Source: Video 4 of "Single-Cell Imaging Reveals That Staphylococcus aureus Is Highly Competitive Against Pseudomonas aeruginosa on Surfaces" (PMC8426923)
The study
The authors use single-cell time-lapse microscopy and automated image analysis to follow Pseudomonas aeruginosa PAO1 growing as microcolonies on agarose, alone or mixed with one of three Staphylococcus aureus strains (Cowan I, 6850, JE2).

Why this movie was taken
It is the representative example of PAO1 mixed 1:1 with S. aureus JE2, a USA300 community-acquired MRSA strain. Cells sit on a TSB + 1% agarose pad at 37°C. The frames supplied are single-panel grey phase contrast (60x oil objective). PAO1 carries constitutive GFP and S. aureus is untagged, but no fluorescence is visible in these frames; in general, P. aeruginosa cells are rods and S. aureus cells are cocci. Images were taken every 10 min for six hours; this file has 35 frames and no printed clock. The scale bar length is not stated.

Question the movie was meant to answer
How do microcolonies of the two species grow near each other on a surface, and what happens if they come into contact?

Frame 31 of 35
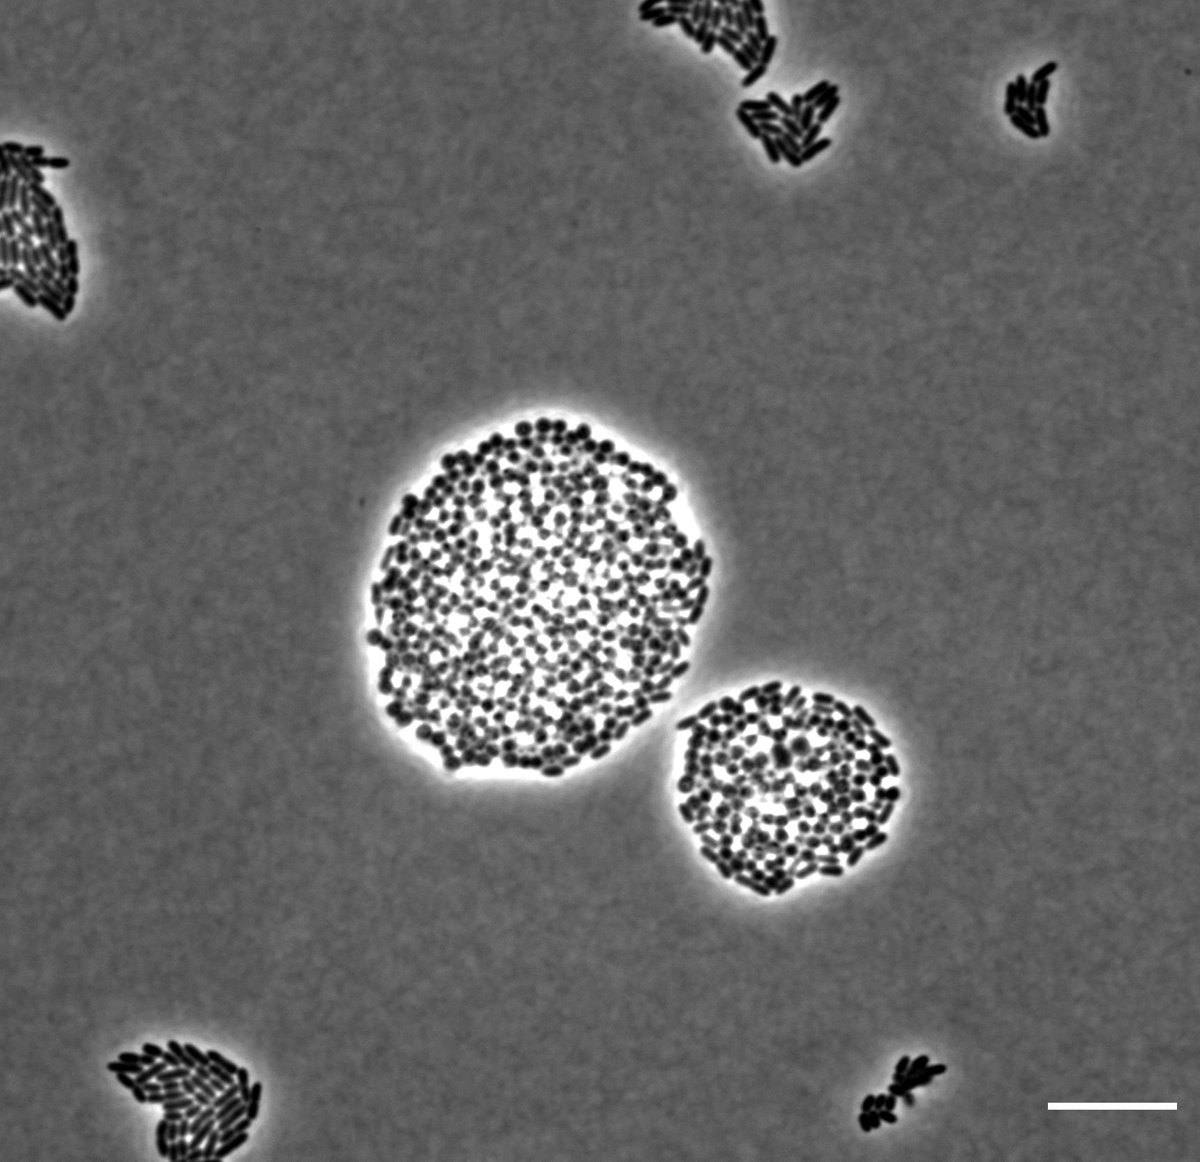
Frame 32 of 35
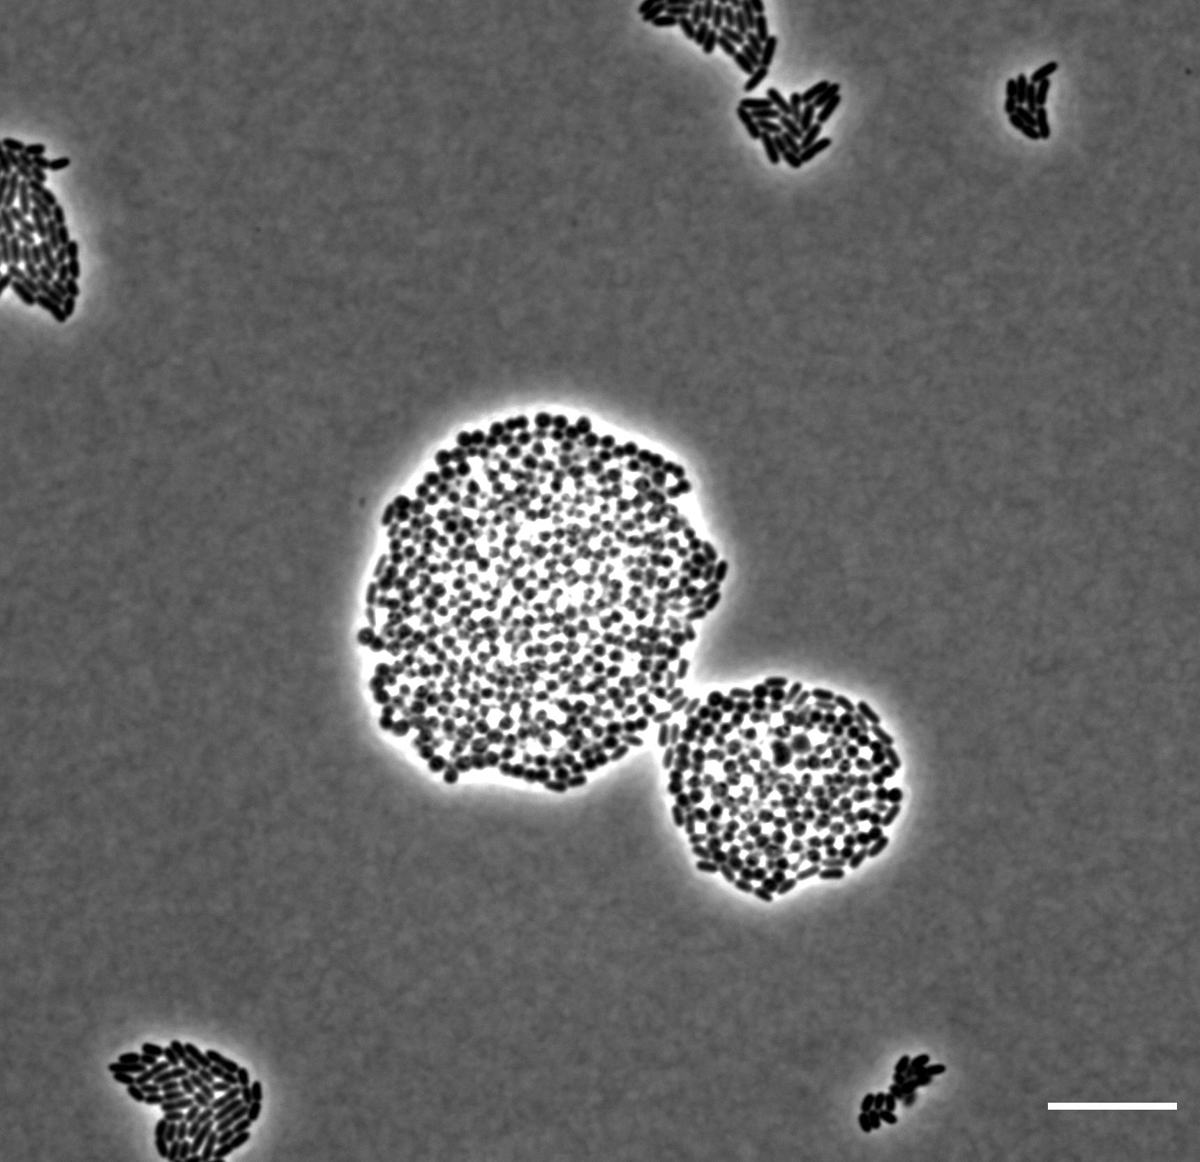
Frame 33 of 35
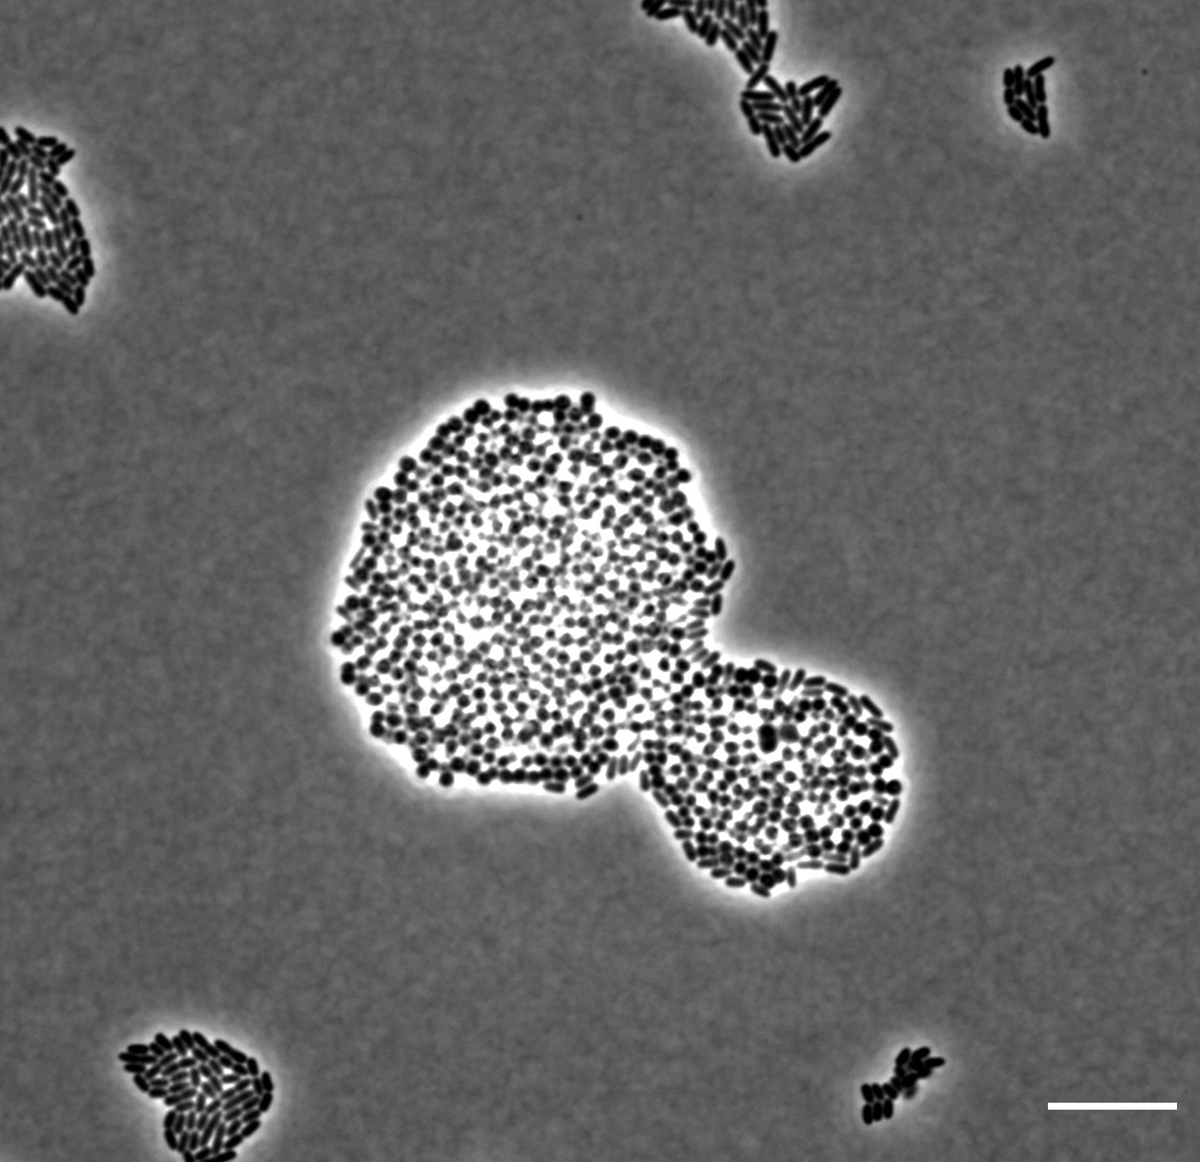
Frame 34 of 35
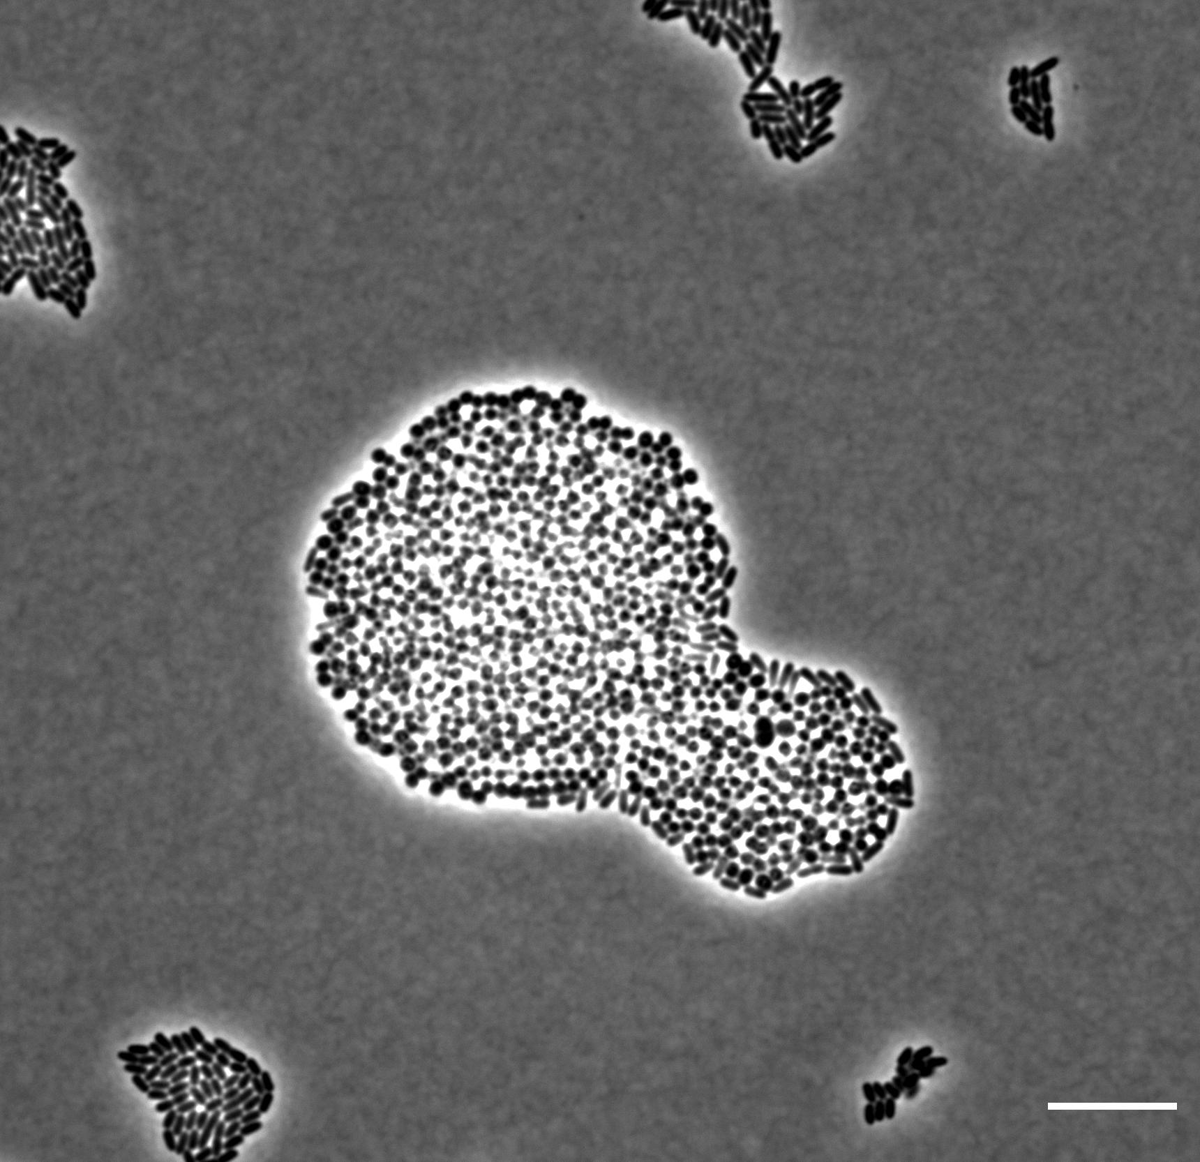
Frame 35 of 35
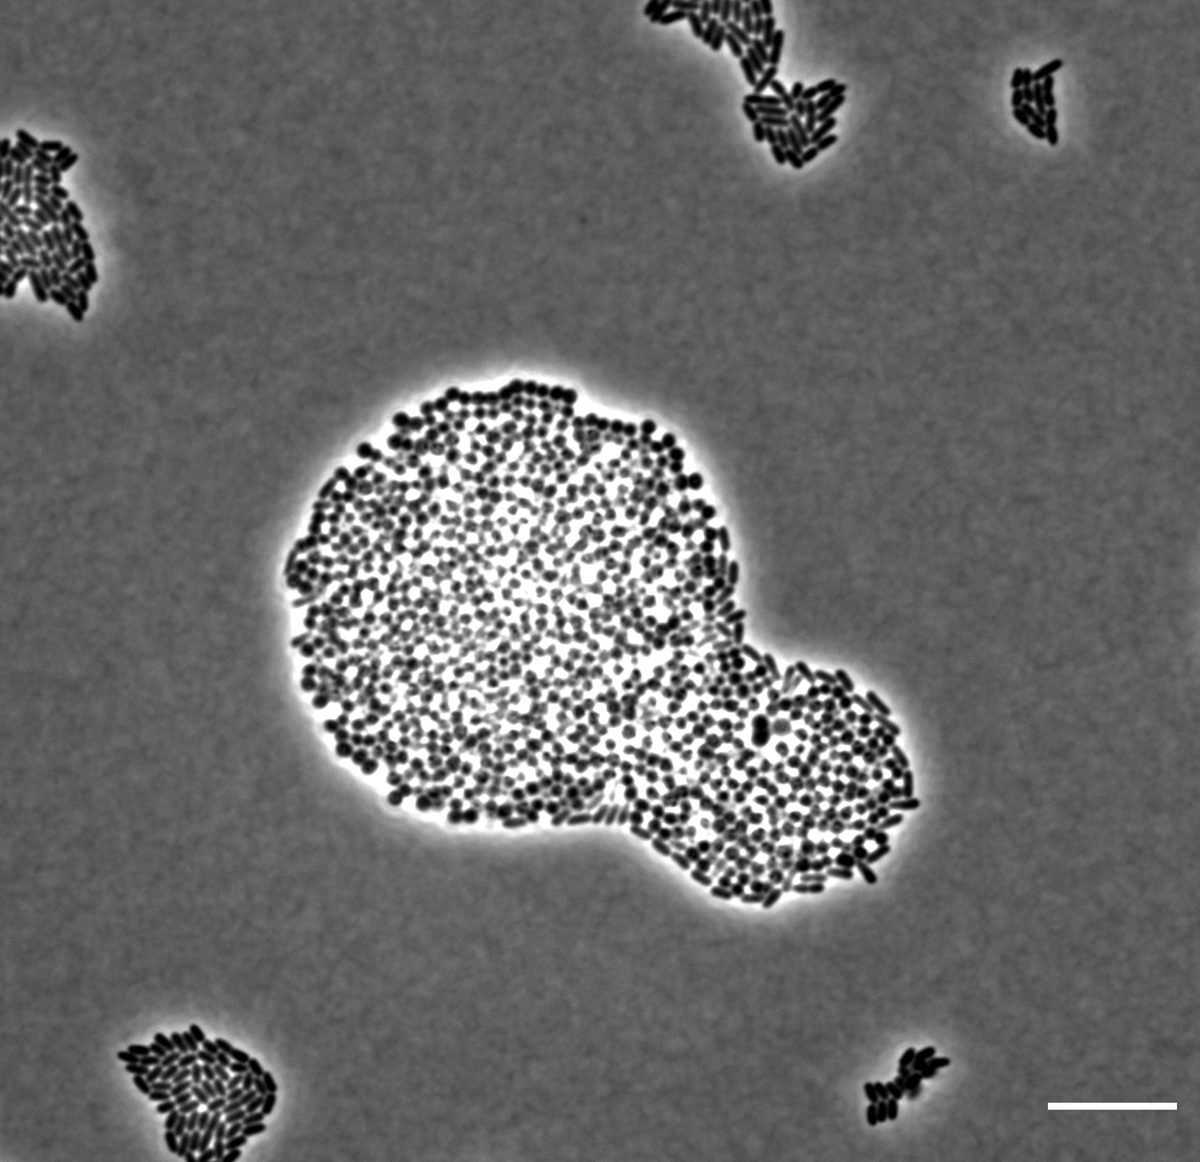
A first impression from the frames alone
After fusion the far margin of the larger colony speeds up while the smaller colony nearly stops spreading. Before contact the two colonies enlarged at similar relative rates. After fusion the larger colony's left margin advances about twice as fast or more over several frames, its top margin moves less, and the smaller colony's outer margin is nearly static. The effect outlasts the first film-driven step. A speculative reading is that the smaller, more curved colony drains into the larger one, as a small droplet does under Laplace pressure, with dividing cocci carried through the neck. Alternatives are one-sided division, recoil from coalescence, or a shared liquid film favouring spread at the larger margin.

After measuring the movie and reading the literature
Merged bacterial colony slides sideways as gel shifts
In the one fusion measured, the larger colony's far edge sped up two to three times mainly because the merged patch moved sideways over the gel, starting in the same 10-minute step in which the gel shifted and contracted; what moved it is untested, and the smaller colony emptying into the larger is not needed to explain it.

What moved the colony is untested. There is one event, no comparable fusion in the 3 other movies, and no fixed mark on the glass.

The first reader saw a real change at the large colony's left margin. Its advance in 3 of 3 post-contact steps (32, 30, 21 px) exceeds all 7 earlier steps (3-11 px). The claim that the small colony nearly stops holds clearly in only 1 of 4 sectors: its right margin falls from a mean of 4.1 to 1.6 px, while its bottom hardly changes.

The stills hide a second event. The gel's texture is still until frame 32; in the next step it shifts several pixels and contracts by 1.2% along x. Whole-image drift correction, which the authors used, cannot remove that. Correction makes the left-margin effect larger. Four isolated Pseudomonas colonies stayed within 1.3 px of the gel in 12 of 12 steps.

Inside the merged colony the large lobe moved left relative to gel by 9-13 px per frame in 3 of 3 steps, after near-zero motion. The small lobe moved the same way by about 4-7 px, though one pre-contact estimate was as large. Growth plus this drift gives about 25, 24 and 18 px on the left, most but not all of the 32, 30 and 21 measured.

Drainage is not supported as the main cause, but is not refuted. At the default setting small-side cells rose 40% and large-side cells 52%, against 41% and 51% before. Yet in 16 of 20 settings the small side gained less than in its last earlier window, and area tilts the same way. About 0-24 cells could have crossed, or the small side simply grew more slowly. A dark cell pair did move 31 px toward the neck.

I favour sliding started by a gel or film disturbance, at about 45%. Late gel contraction occurs in 2 of 3 other movies, and one Pseudomonas-rich pair in movie 2 fused on still gel with no far-margin jump. Against it, 2 of 3 sliding steps came with strain of 0.3% or less, so uneven drag, perhaps caused by fusion, remains at about 28%.

The paper's text, as read, does not discuss this; its Movie S4 plot shows unequal late counts. The nearest paper opened, PMC11445780, shows pushing between colonies. What remains is one confounded event, scored low.

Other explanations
1. Uneven drag or wetting, possibly caused by fusion, with no gel event needed: about 28%. For: sliding outlasts the main strain, and the left margin was already the fastest before contact. Against: onset coincides with the gel movement. No direct test.
2. Drainage of the small into the large colony as main cause: about 12%. For: a dark cell pair in the small lobe moved 19, 6, 6 px toward the large lobe, against 0.6-3.9 before. In 20 detector/line settings, the small side's 3-step gain was below its last pre-contact gain in 16, equal in 1 and above in 3; the large side's was above in 18. Area agrees: small side +34% after 32 against +42% before; large +51% against +41%. Taken at face value this allows about 0-24 cells to have crossed. Slower growth of the small side would look the same. Against: at the default setting cells rose 161->226 (+40%) and 398->605 (+52%), against +41% and +51% before; every small-side value (27-49%) lies within its earlier range (14-51%); the top margin slowed and the whole large lobe moved as a body, where injection should push all free margins. Cells crossing the neck were not tracked.
3. One-sided division: about 7%. For: the paper's JE2 group 2 count, labelled in the left of the large lobe, rises late while groups 1 and 3 flatten. Against: merged groups rely on clustering and manual edits; local expansion after contact does not favour the left consistently (left 13.0, 11.9, 12.0%; right 12.0, 15.5, 10.4%).
4. Neck coalescence alone: about 5%. Should pull both far margins inward.
5. Image drift or skipped frame as whole cause: about 3%. Correction enlarges the left effect; area growth is continuous.

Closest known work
Nearest opened: PMC11445780 (passages), same laboratory. Same: PA with S. aureus among other species as microcolonies on agarose pads, and physical pushing by fast-growing neighbours after contact. Differs: early-merged and inseparable colonies were excluded, others split by hand; no sliding or margin asymmetry after fusion in passages read. Left as new: one description of a merged patch drifting toward its larger lobe, confounded by gel movement.
PMC4208374 (passages): E. coli under agarose against glass, with friction and agarose elasticity shaping expansion; no fusion in the passages read.
Abstract openings only: PMC9802340 (Serratia colonies exert long-range transient stress on hydrogels), PMC12568390 (M. smegmatis sliding), PMC8132470 and PMC4565587 (Neisseria microcolony assembly), PMC6180060 (E. coli monolayer as active nematic). All differ in organism or scale, and none of the openings describes this event.
Six searches showed no matching result.

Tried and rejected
Threshold-only masks broke up once the interior brightened; cell-seeded masks checked by overlay replaced them. Watershed lobe splitting failed at frame 35; a gel-fixed line replaced it. A coarse flow map had only 3-4 usable windows in the large core at 32->34 and was repeated with smaller windows. The isolated S. aureus colony in movie 2 gave noisy octant advances, mostly 1-6 and up to 9.6 px, with no sustained one-sided run. My first draft said the count test refuted drainage and allowed about a dozen cells; recounting the 20 settings showed a consistent small tilt toward the large side, so I widened the allowance to 0-24 cells and raised drainage from 7 to 12%. I also lowered the gel-event explanation from 55 to 45%. Not run: tracking cells through the neck, the earlier fusion at frames 16-19, sliding of colonies during gel contraction in movies 1 and 2.

